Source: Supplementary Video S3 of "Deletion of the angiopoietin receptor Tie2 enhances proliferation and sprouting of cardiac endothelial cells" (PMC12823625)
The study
The authors ask what the endothelial receptor tyrosine kinases TIE1 and TIE2 do in blood vessel cells. They delete one or both genes in the endothelium of adult mice and compare heart, kidney and lung; in parallel they silence TIE1 or TIE2 in cultured human umbilical vein endothelial cells (HUVECs).

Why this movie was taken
It belongs to a set of three culture movies: control shRNA (shScramble, S1), shTIE1 (S2) and shTIE2 (S3, this one). Here the HUVECs were treated with a lentivirus carrying an shRNA against TIE2 (clone A). Single panel, grey-scale transmitted light that looks like phase contrast; no fluorescent marker, so grey levels do not report a particular molecule. The paper's text cites the movies with a monolayer wound closure assay, but the caption gives only the treatment, so the exact culture set-up at the first frame is unsure. No clock or scale bar is visible in the frames supplied; frame interval, total duration and scale are not given.

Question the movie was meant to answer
How do HUVECs treated with shRNA against TIE2 look and behave over time, for comparison with the control and shTIE1 movies?

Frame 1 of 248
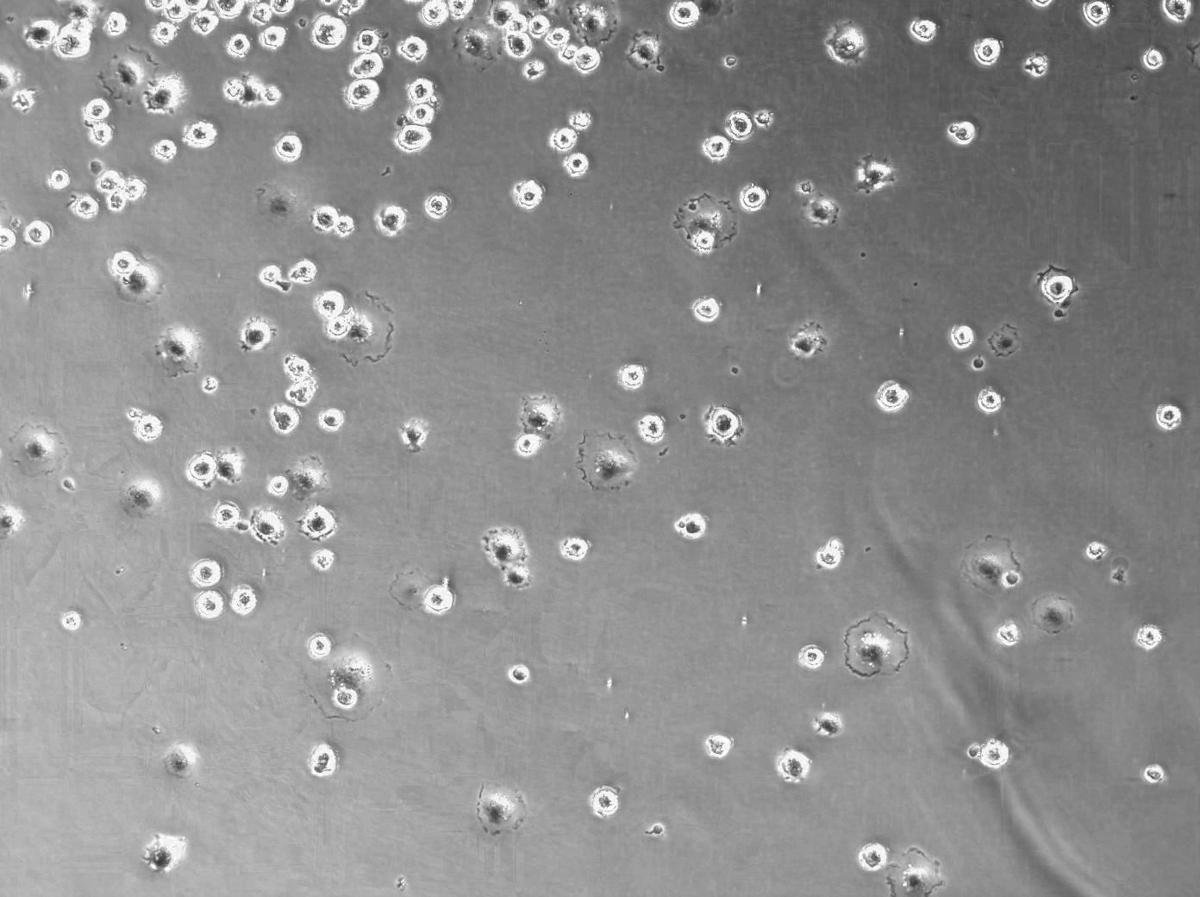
These human umbilical vein endothelial cells are just starting to settle on their substrate, as expected soon after detachment and replating. Most are still rounded and highly refractile, because a tall, compact cell body bends light strongly. A minority have flattened into a "fried egg": a thick centre holding the nucleus, ringed by a thin sheet with a scalloped edge. Such all-round spreading probably reflects integrins gripping the matrix while branched actin pushes the membrane outward in every direction, before the cell picks a front and rear. Cells are crowded in one corner and sparse elsewhere, and there is no monolayer or wound edge yet. Some touch, but flattened endothelial junctions are not evident.

Endothelial cells normally go on to polarise, crawl and join through VE-cadherin into a flat sheet. In other work, angiopoietin-bound TIE2 signals through PI3K–AKT to support survival and stabilise junctions, and in isolated cells it gathers at matrix contacts and influences migration; TIE1 modulates it. The shRNA against TIE2 therefore tests whether spreading, movement, survival and sheet formation need this receptor. Knockdown itself is invisible here, and round cells could be unspread, dying or poorly attached; only later frames can separate these, and any TIE2 effect needs the control movie.

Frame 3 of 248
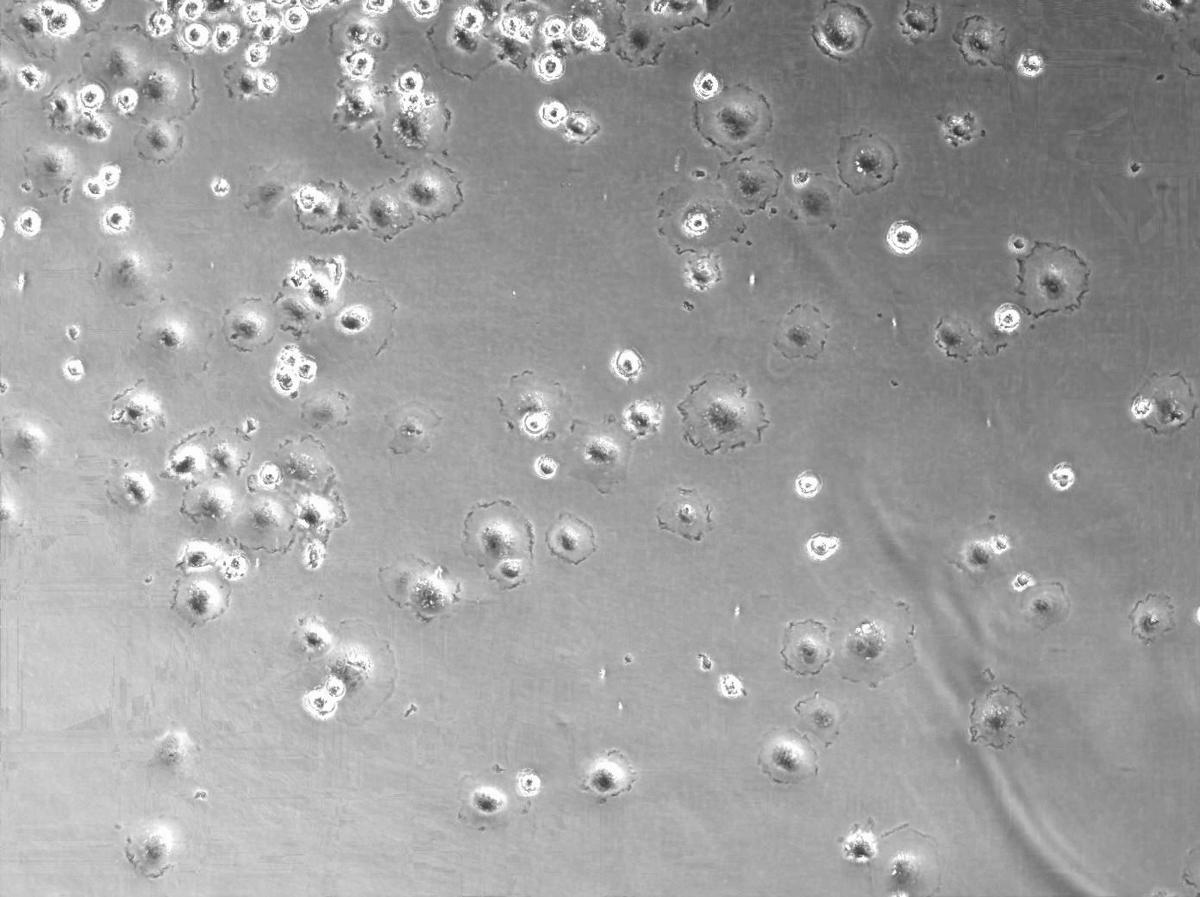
Many of the cells that were still rounded have now spread, which largely settles the earlier ambiguity: most were live and merely unspread, not dying. Their bright halos fade as the tall bodies sink into low domes, each ringed by a broad thin lamella. Integrin adhesion is probably driving Rac and Arp2/3 to build branched actin around the whole rim, while membrane stored in surface folds supplies the extra area. The dark, crinkled edges fit ruffles, where protruding membrane lifts before it is anchored.

Outlines remain nearly circular, so few cells have chosen a front and rear. In the small clusters, expanding lamellae now meet their neighbours; this could allow VE-cadherin contacts to start, but junctions cannot be identified here. Rounded cells persist mainly in the crowded corner and beside or apparently on top of spread cells, perhaps because they lack free matrix.

Cells given the TIE2 shRNA can therefore attach and spread; whether they do so at normal speed needs the control.

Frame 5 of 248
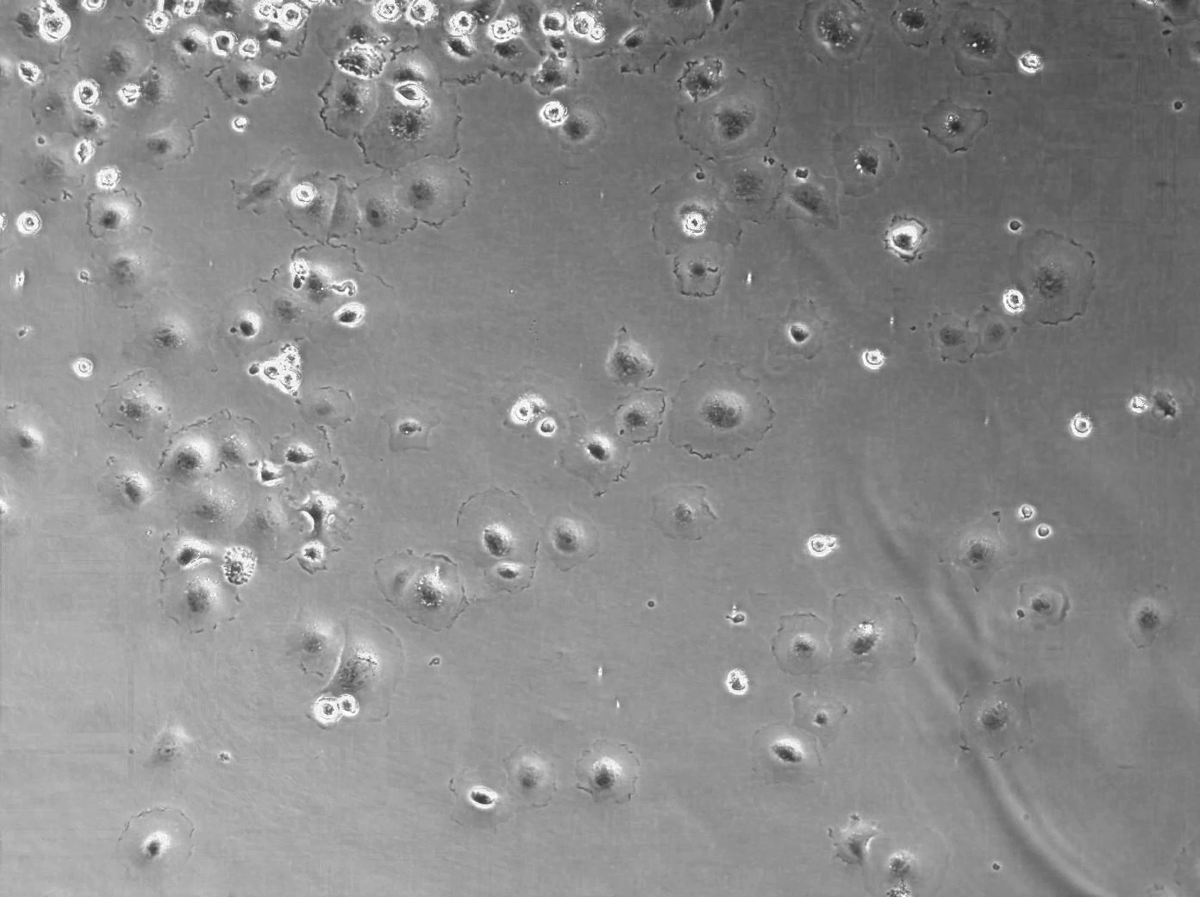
The endothelial cells are moving from all-round spreading toward breaking symmetry. Late starters still join in: an isolated rounded cell has pushed out a ruffled skirt, and a small crinkled cell has flattened into an angular sheet. Cells that spread earlier have widened further, but several now carry dark ruffles along only part of their rim while the rest is smooth. A few have become wedge- or teardrop-shaped. Probably Rac-driven actin assembly is becoming confined to some sectors while RhoA–myosin tension draws in others, though none has clearly crawled yet.

In some flattened cells the centre has become more compact and refractile while the lamella stays spread, perhaps through contraction. Where lamellae meet, some neighbours now share a narrow boundary, consistent with early cell–cell contact; VE-cadherin cannot be seen.

Fewer rounded cells remain in the crowded corner. Some isolated ones appear displaced, suggesting weak attachment, and one beaded, bleb-like cell in a cluster could be stressed or dying. Symmetry breaking can thus begin after TIE2 shRNA treatment.

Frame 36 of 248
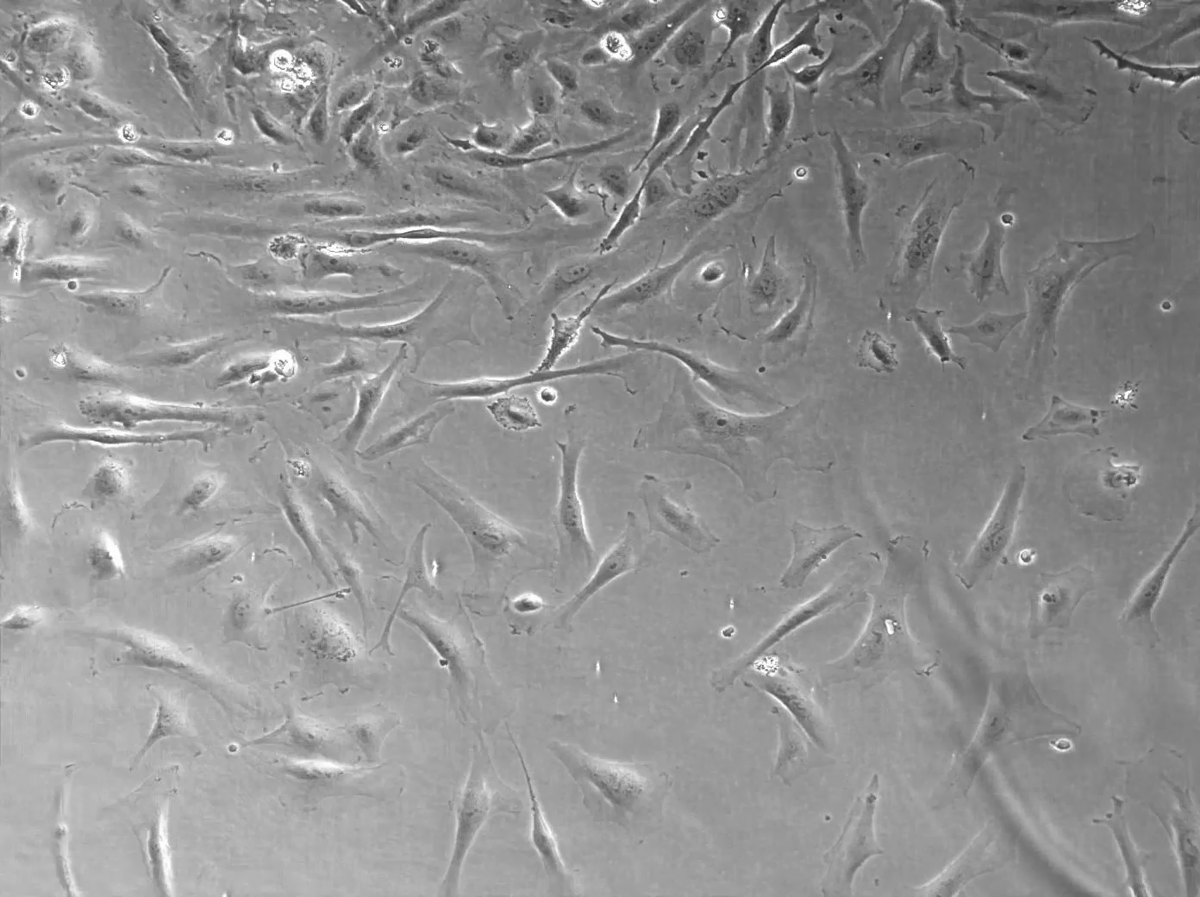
The endothelial cells have switched from all-round spreading to polarised, migratory shapes. Discs gave way first to compact spindles and wedges, then to long bipolar cells with narrow trailing ends and ruffles largely confined to their tips; many also changed position, so they are now crawling. Probably Rac-driven actin protrudes at the ends while RhoA–myosin pulls in the flanks. The compact centres seen earlier fit the start of that contraction.

Where cells are crowded, neighbours have lined up side by side in parallel streams and drawn-out strands, perhaps through contact guidance, adhesion or mutual pulling. Gaps remain and there is no cobblestone sheet. Sparse cultured endothelium often elongates too, so this shape cannot be credited to TIE2 loss without the control.

Most rounded cells have spread, but one refractile clump never did, and several granular, crinkled cells now look shrunken and are probably stressed or dying. Division could also add cells, but I cannot confirm one here.

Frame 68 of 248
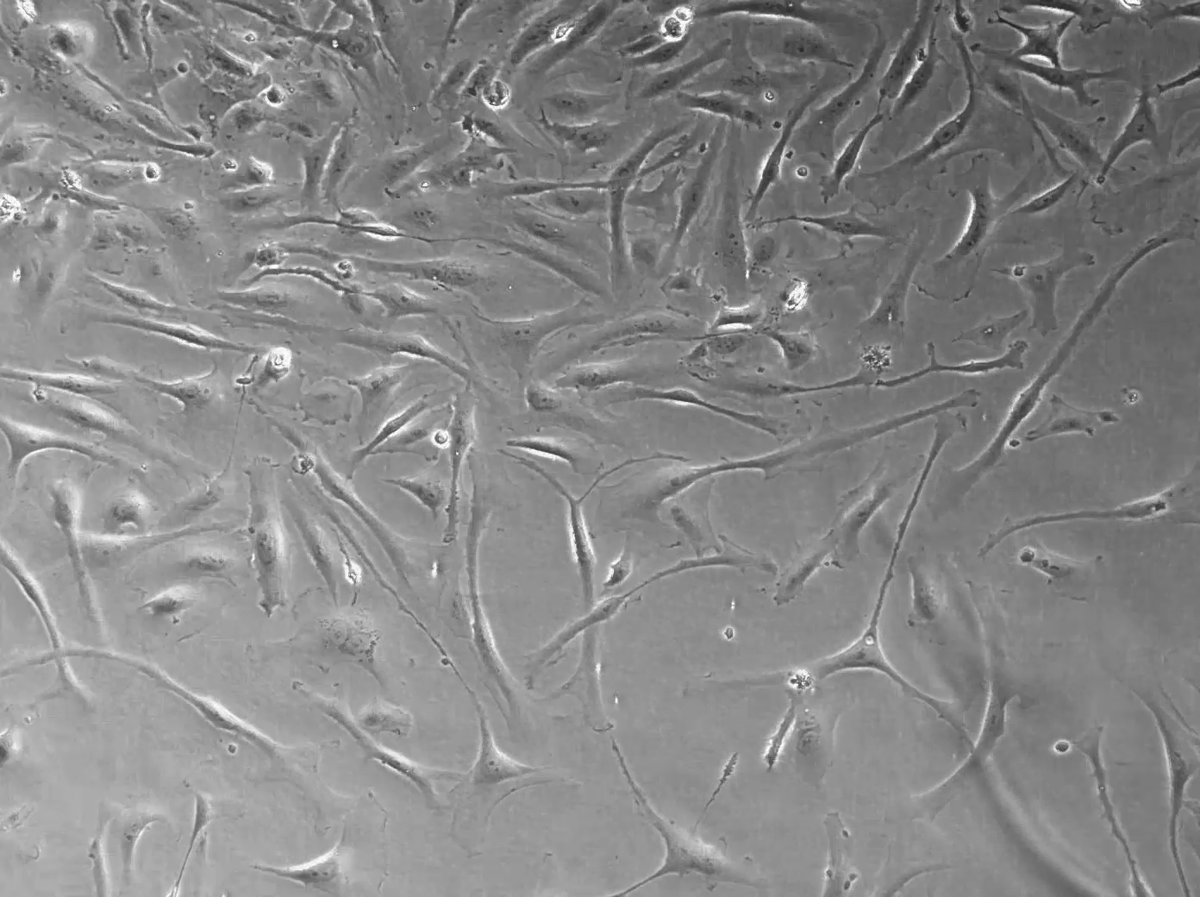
The endothelial cells keep crawling and stretching but are not yet settling into a sheet. In the sparse region, compact spindles have become very long, thin cells, some spanning several times their former length, with ruffles at the far tips. Their fronts are probably advancing faster than their rears let go. One cell beside the refractile clump moved away while still joined to it by a thread that thinned, as expected when old adhesions release slowly.

Several cells have forked or become three-armed. One three-armed cell lengthened its arms while its body barely moved, probably because rival Rac-driven fronts pull against each other. Long processes now reach or cross neighbours, giving a loose, open mesh, but stable junctions cannot be identified.

In the crowded region, the parallel streams and the dark drawn-out strand have loosened and re-formed at new angles, so those alignments were transient. Cells also occupy more of the adjoining gap. Weak junctional anchoring after TIE2 loss could contribute, but low density alone might suffice; the control must decide.

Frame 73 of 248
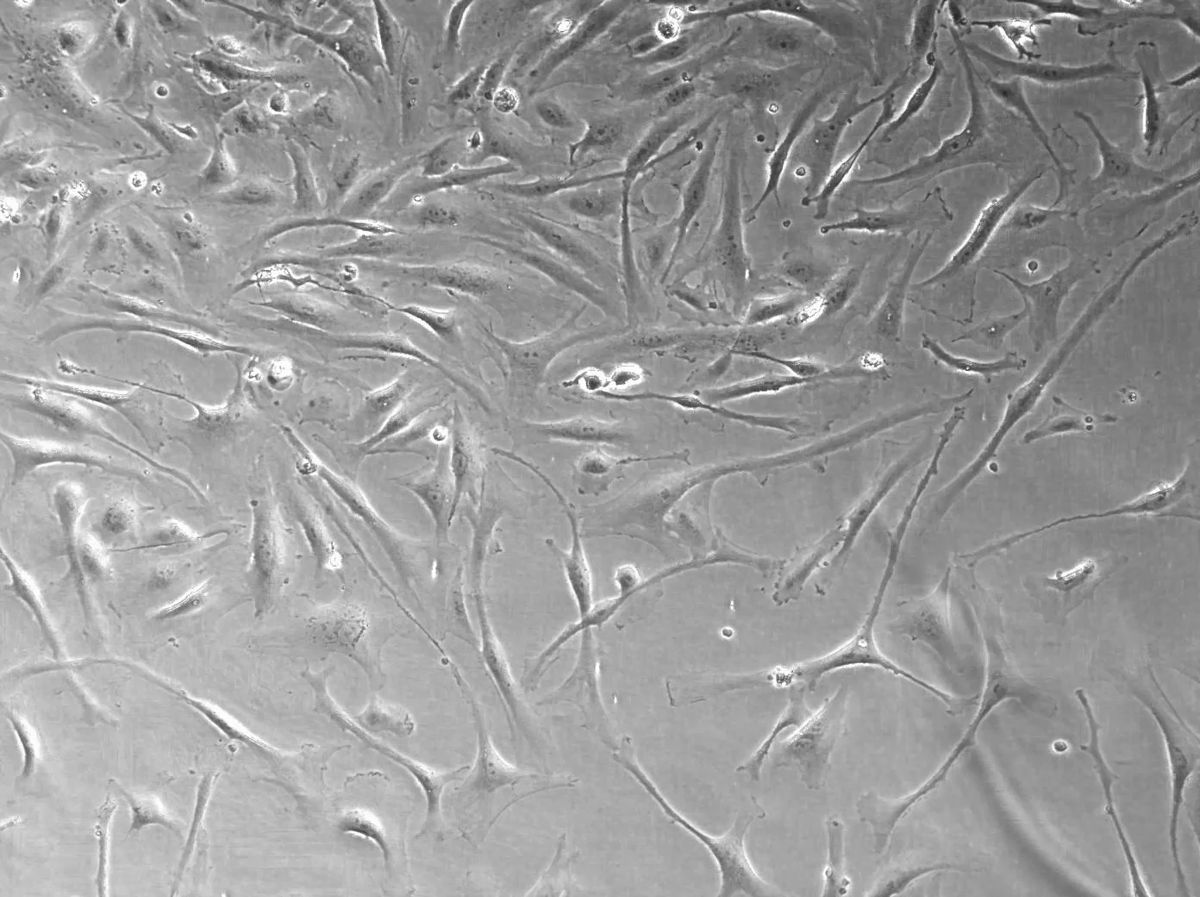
At least one endothelial cell has probably divided while its neighbours keep crawling. In the centre of the culture, a cell contracted into a bright spindle, then gave way to two adjacent refractile bodies. That sequence fits mitotic rounding and cytokinesis, although chromosomes are not visible and the pair must still re-spread to prove it. If so, it weighs against a complete block of proliferation after TIE2 shRNA.

Tails are also letting go: the thread near the refractile clump vanished early on. A neighbouring cell spread a broad, concave front toward that clump as its rear drew into a thin, beaded strand. Adhesion turnover and myosin pull probably drive this, so release is slow but not blocked. The three-armed cell has widened one arm while its body stays put, as if its fronts still compete.

Two cells in the crowded region became bright and ragged, suggesting stress or death, though contraction is possible. The gaps persist.

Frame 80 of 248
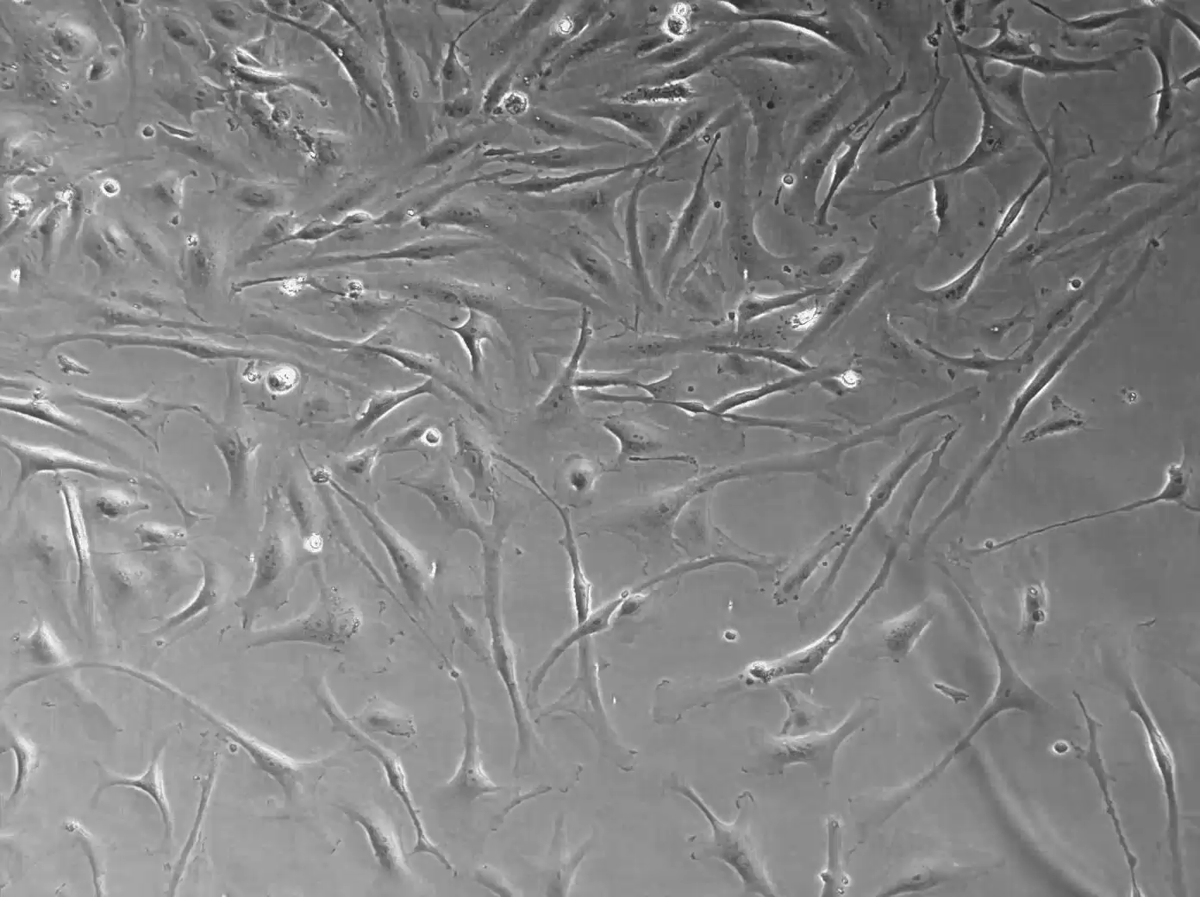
The endothelial cells are resolving earlier tugs-of-war, mainly by letting go. The three-armed cell drew one arm out into a thin, beaded thread, which then snapped and left its tip on the substrate; the cell became two-ended, with its body shifted toward the arm it had been widening. Probably that front won the contest for Rac-driven actin, while myosin pulled on the losing arm. Near the refractile clump, the beaded tail also snapped and left a small fragment, so in both cells adhesion at the far end outlasted the thin strand. The freed cell then lost its concave front and drew into a narrower body.

The suspected daughter pair flattened by frame 76 into two small, thin cells lying side by side. That completes the sequence of rounding, cytokinesis and integrin-driven re-spreading, so this was almost certainly a division, and TIE2 shRNA does not block proliferation completely. One ragged cell in the crowded region shrank into bright granules, favouring death there.

The open mesh persists, so TIE2-shRNA cells remodel actively without closing into a sheet.

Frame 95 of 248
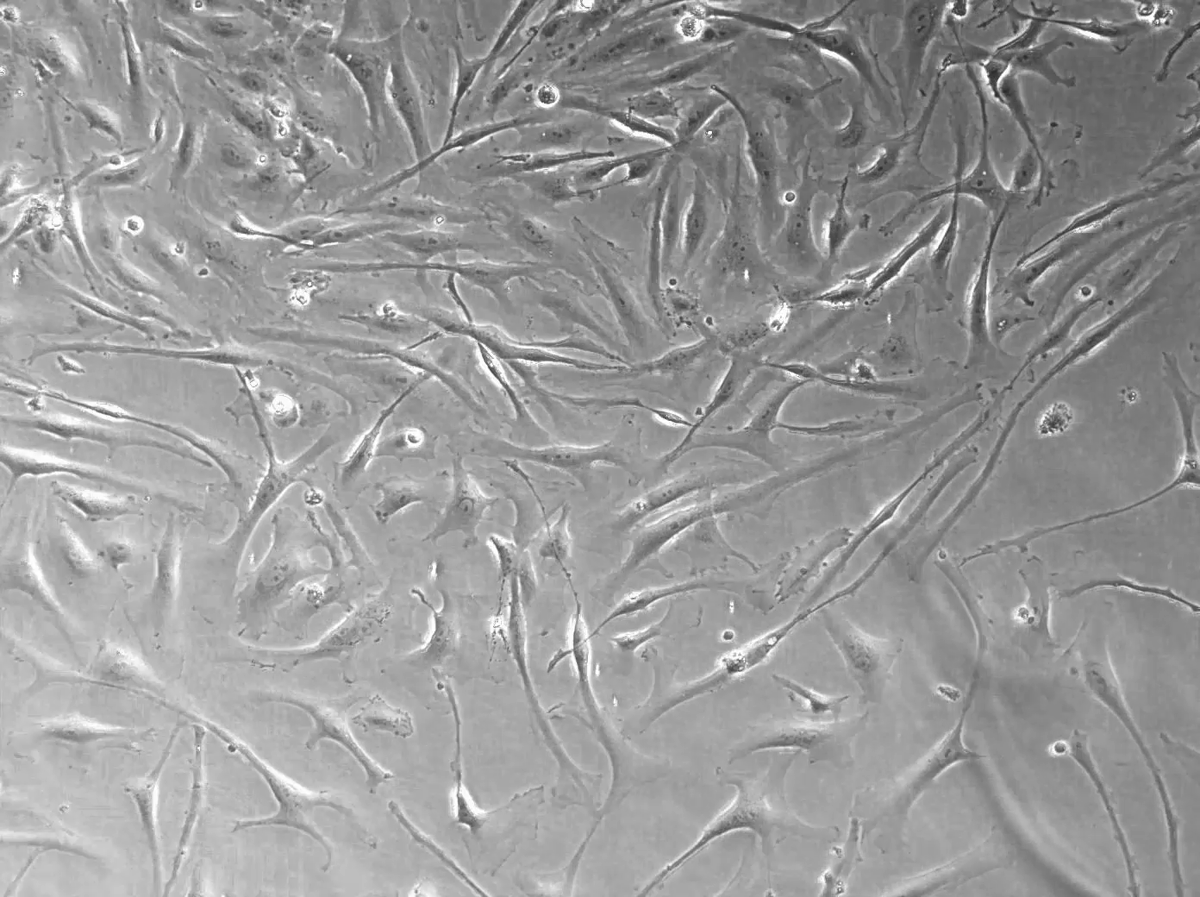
Another endothelial cell, this one in the crowded region, has divided. It rounded into a bright ball, became a tight refractile pair, then roughened and flattened among its neighbours within a few frames. That again fits mitotic rounding, cytokinesis and integrin-driven re-spreading, so some cells given TIE2 shRNA keep cycling; the rate needs the control.

Elsewhere the cells keep trading contacts. A branched cell in the sparse area carried its body toward its broad front, leaving a thin, curved tail, as expected if Rac-driven protrusion leads while rear adhesions release late. Near the centre, a long cell pulled in its upper end as an adjoining cell became star-shaped. Spindles nearby lined up end to end and crossed into new chains, though junctions remain unidentifiable.

One small isolated cell near the open area repeatedly drew into a granular lump and pushed out thin sheets again, so such collapse can be reversible contraction rather than death. In the centre, by contrast, a slim cell lying against a long neighbour broke up late into a ragged, beaded ball, which favours stress or death. The gaps remain.

